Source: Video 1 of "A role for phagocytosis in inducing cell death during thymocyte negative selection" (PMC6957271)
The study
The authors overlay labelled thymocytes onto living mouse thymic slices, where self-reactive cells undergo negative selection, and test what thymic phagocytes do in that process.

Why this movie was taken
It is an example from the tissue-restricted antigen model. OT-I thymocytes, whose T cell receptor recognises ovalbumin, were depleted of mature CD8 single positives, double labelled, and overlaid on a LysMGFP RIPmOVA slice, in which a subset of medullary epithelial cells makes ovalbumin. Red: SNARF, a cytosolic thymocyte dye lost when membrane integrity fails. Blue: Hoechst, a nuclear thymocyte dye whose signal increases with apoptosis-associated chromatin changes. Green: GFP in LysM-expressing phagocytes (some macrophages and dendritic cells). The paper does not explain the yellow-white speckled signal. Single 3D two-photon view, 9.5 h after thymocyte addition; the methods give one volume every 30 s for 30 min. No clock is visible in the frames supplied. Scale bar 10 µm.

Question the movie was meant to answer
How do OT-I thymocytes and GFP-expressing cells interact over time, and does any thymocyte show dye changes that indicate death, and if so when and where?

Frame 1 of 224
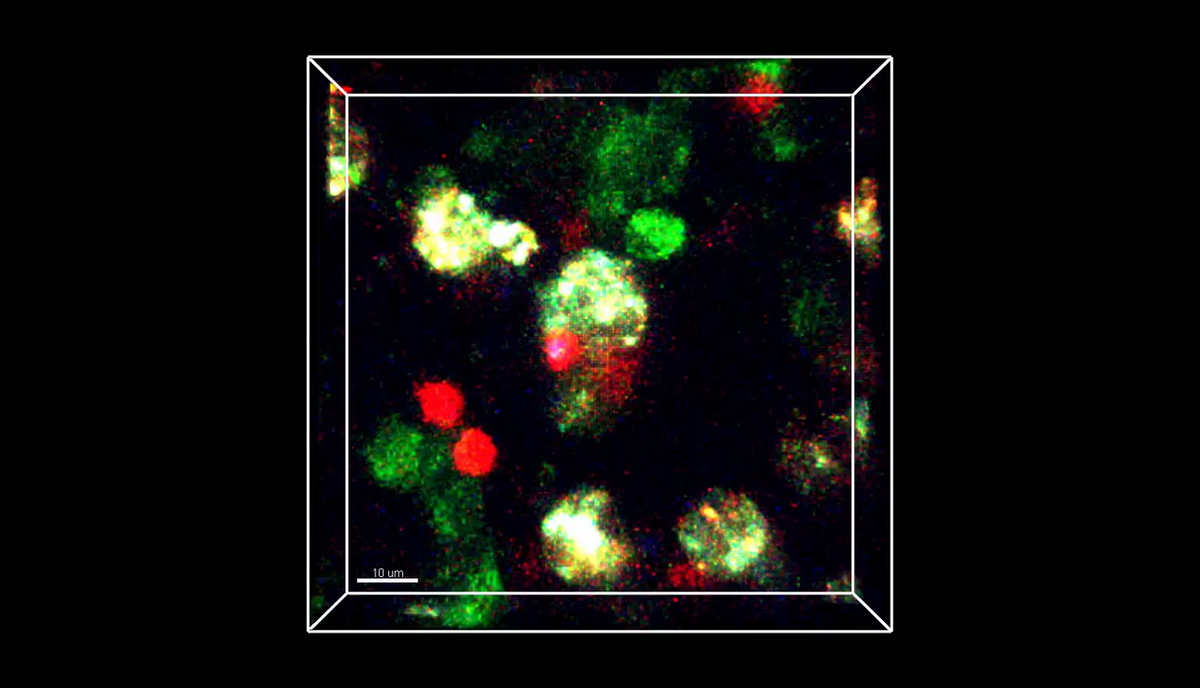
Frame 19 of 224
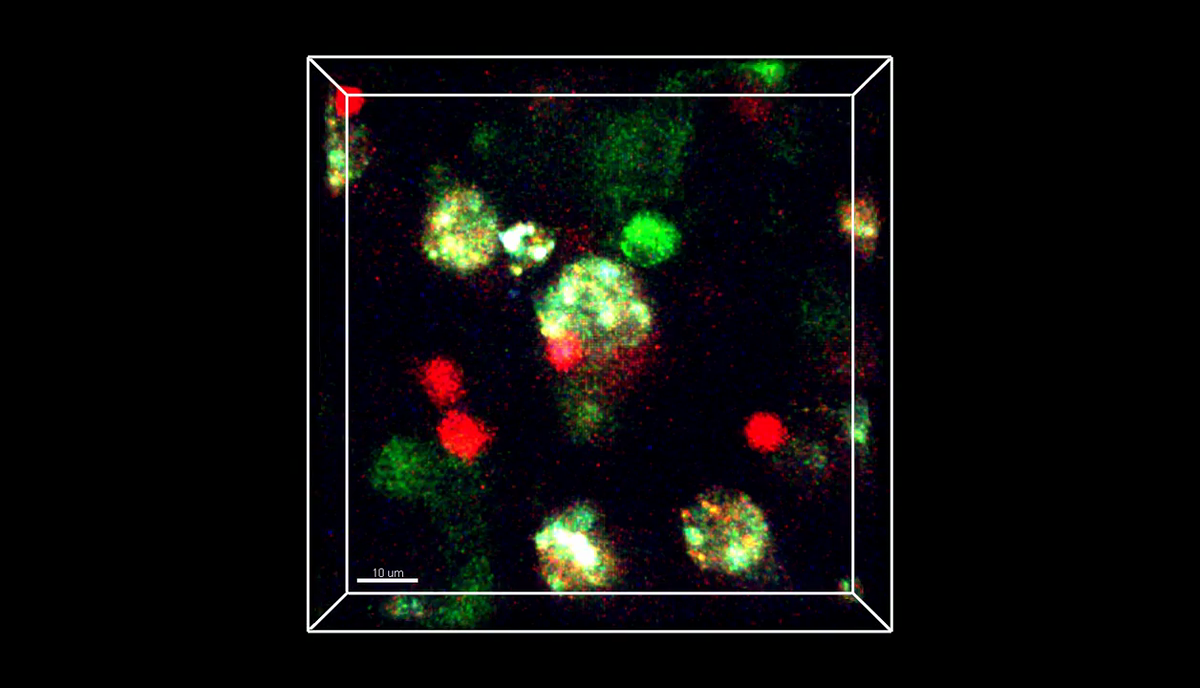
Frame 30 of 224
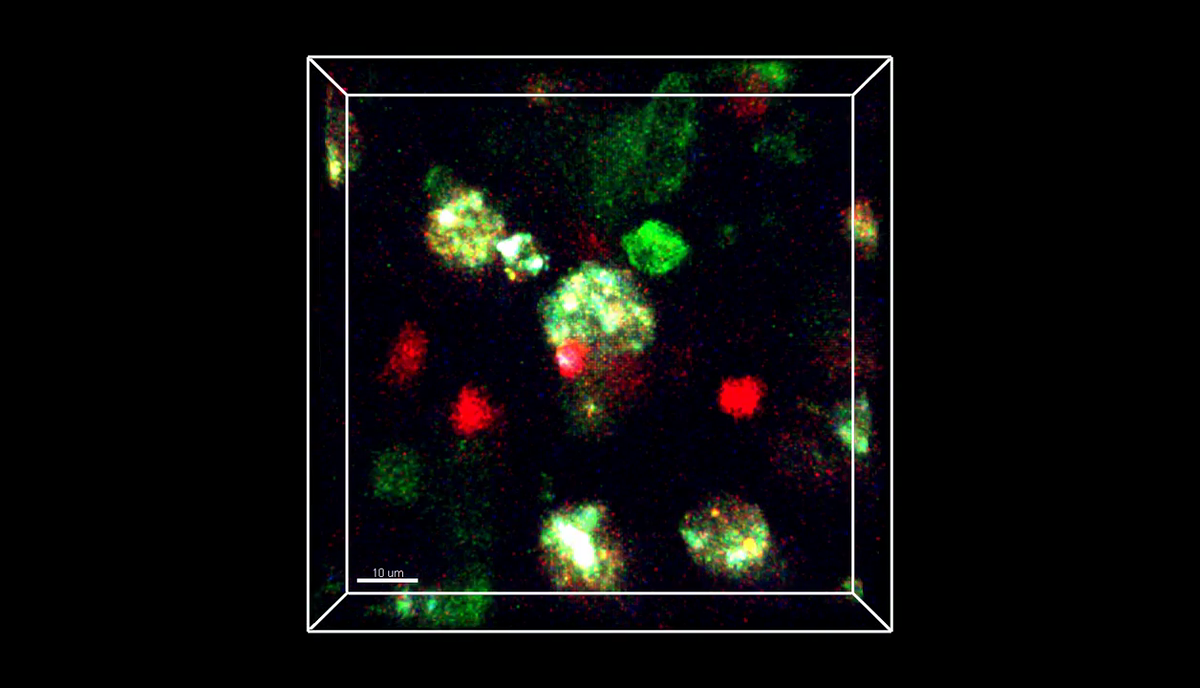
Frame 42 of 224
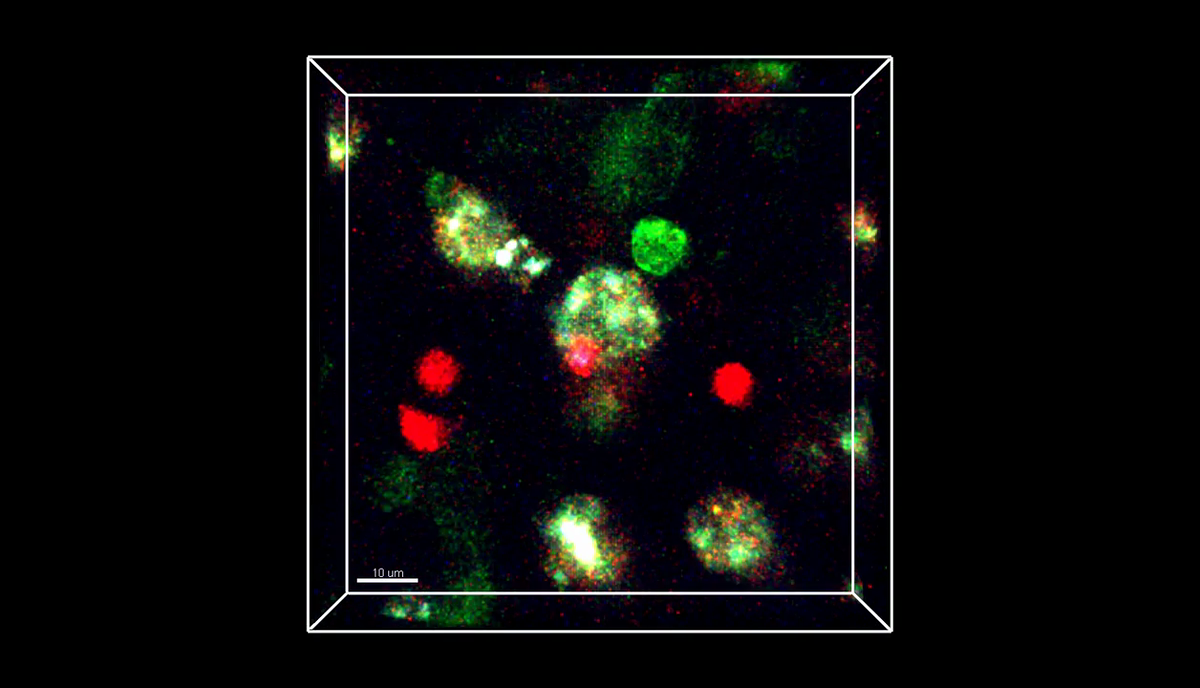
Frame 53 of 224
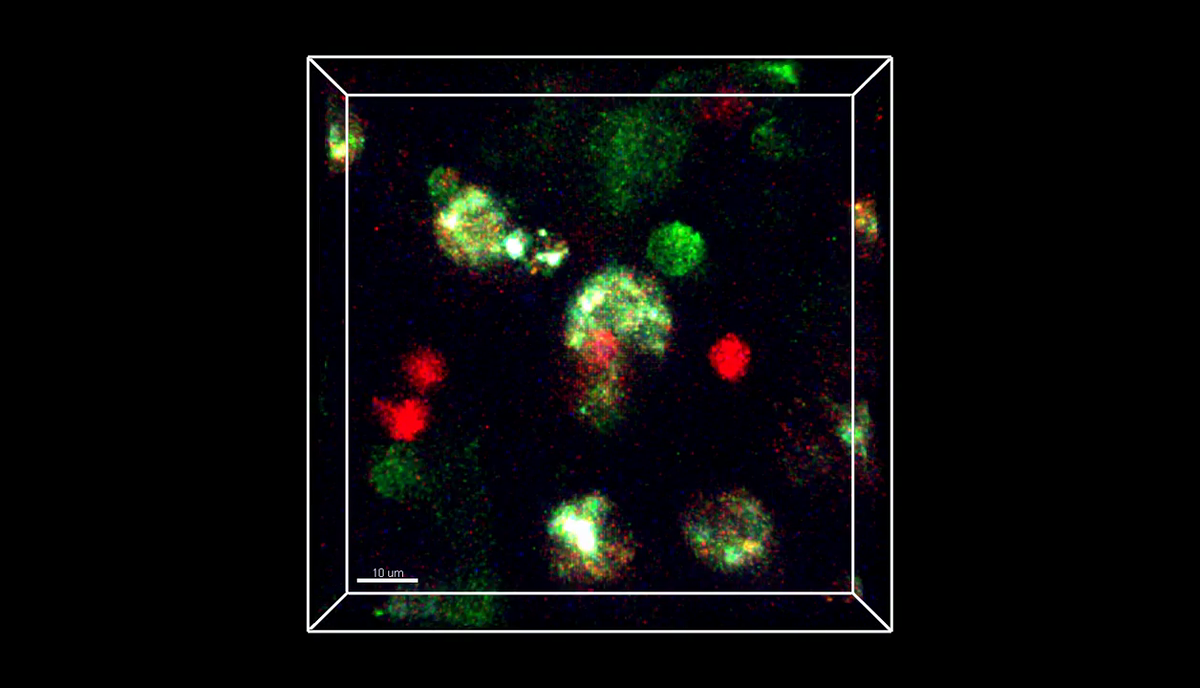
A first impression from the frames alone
The thymocyte moves from the phagocyte's margin into its hollow while still holding SNARF. Seen: at frame 1 the thymocyte sits on the lower flank. By frames 42-57 it lies closer to the phagocyte's centre, and the phagocyte's outline becomes a crescent around it (frames 53-68). In projection I estimate the centre-to-centre distance falls from roughly 9-10 µm to about 6 µm before the main SNARF loss, and to about 4 µm for the later body. Inference: engulfment may start before the membrane fails, so the phagocyte would be taking in a cell that is not yet a corpse. The notes treat engulfment as untimeable, but this inward track gives a possible order. A projection cannot prove internalisation.

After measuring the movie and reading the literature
Thymocyte shifts into phagocyte before main dye loss
In one of two filmed deaths in mouse thymus slices, a young T cell held at the edge of a scavenger cell shifted toward that cell's middle over about six minutes before its dye clearly fell, an order the same laboratory had already published.

What could not be tested comes first: the movie is a projection, so depth, surface cover and true internalisation cannot be measured, and no uptake-block or no-antigen movie exists here. My check of how overlapping cells are rendered failed.

The inward shift itself is there, in 1 of 2 filmed deaths. In Video 1 a thymocyte starts on the lower rim of a large speckled phagocyte, 9.0 µm from the centre of a circle fitted to its rim. It is 7.0-7.4 µm away at frames 30-42, 5.7 µm at 49-53, 4.6-4.8 µm at 57-64 and 2.5-3.8 µm as a white body at 90-98. The offset shortens at a steady angle, and the fitted radius shrinks only about 6%, so drift, turning in the plane and fading do not explain it.

SNARF stays near display maximum through frame 49, drops sharply at 53, and reaches phagocyte level by 79, while free thymocytes stay bright. So 3.3 µm of approach precedes the first sustained drop. The blue/red ratio, the laboratory's death sign, first exceeds its earlier range at frame 79.

Several measurements go against a clean order. The quickest approach, frames 42-57, spans the first dye drop. Saturation could hide earlier loss. Red and blue fall together at frame 53, as a change of depth would also give. The crescent is wider than the thymocyte, its mirror position is darker still, and green surrounds only about half the thymocyte until frame 72. The held thymocyte is already much bluer than free ones at frame 1 (119 against 16-21), partly from phagocyte light, so an intact membrane is shown but 'not yet a corpse' is not. In Video 2 the thymocyte makes no lasting inward move while it holds SNARF; the step comes once most of the dye is gone.

I put uptake beginning before the main dye loss at about 60% for this one cell, with out-of-plane sliding and simultaneous entry at about 20% each.

The source paper shows the event in Fig. 2b, still orange when farther in, calls it death concurrent with phagocytosis, and draws a cup before death in its model. The nearest known paper, from the same laboratory in 2013 (PMC3660248), reports that engulfment precedes membrane permeabilisation and chromatin condensation, with 31 of 31 deaths in close contact or enclosed. What remains new is a measured track for a single cell.

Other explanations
1. Sliding or turning over the front or back of the phagocyte, out of plane, about 20%. For: it gives the same shrinking offset; red and blue fall together at f53 (red 241 to 188, blue 142 to 64) and dip and recover together at f34, as a depth change would. Against: green over the thymocyte is about half that of the opposite side, but the lower zone was already dim. My check of how overlaps are rendered failed: the mask caught the second phagocyte's own bright core, not the crossing thymocyte.
2. Entry and SNARF loss together, about 20%. For: display saturation hides early loss; the quickest approach spans f49-53; Video 2 looks this way. Against: 37-71% of pixels stay saturated through f49 while 3.3 µm is covered.
Not exclusive of these: the crescent as a nucleus or resident gap, about 50% as a contributor (dim mirror position). Fading as sole cause, under 5%: green fell from 236 to 145 by f60 but the fitted radius only about 6%. Drift or in-plane rotation, about 2% (constant angle).

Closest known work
Nearest: PMC3660248 (opened), Dzhagalov 2013, same laboratory, SNARF/Hoechst and LysM-GFP slices: 31 of 31 deaths in intimate contact or enclosed; 'engulfment by macrophages precedes the permeabilization of the plasma membrane and chromatin condensation'. Same: the order proposed here. Differs: F5 thymocytes with added peptide, not OT-I on RIPmOVA; times of contact and death. Left as new: only a measured inward track and partial cover for one cell.
PMC6957271 (source, opened): shows this event and argues phagocytosis promotes death.
PMC9205596 (abstract only): Drosophila testis, live germ cell progenitors engulfed before DNA fragmentation.
PMC4568951 (abstract only): microglia engulf living photoreceptors.

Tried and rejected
Green-mask centroid as phagocyte centre: same trend but distorted by fading and the tail; replaced by a circle fit. Landmark drift correction: landmarks disagreed by up to about 35 px, so only relative position was used. Overlap test of the rendering mode: invalid mask, no conclusion. Green cover after f87: not used, since the white body adds green. Video 2 independent estimate: unreliable from f105, where the peak jumps to other structures; the first tracker may also follow speckles there. My earlier reading that Video 2 drifts inward to 5.5 µm before dye loss is withdrawn.

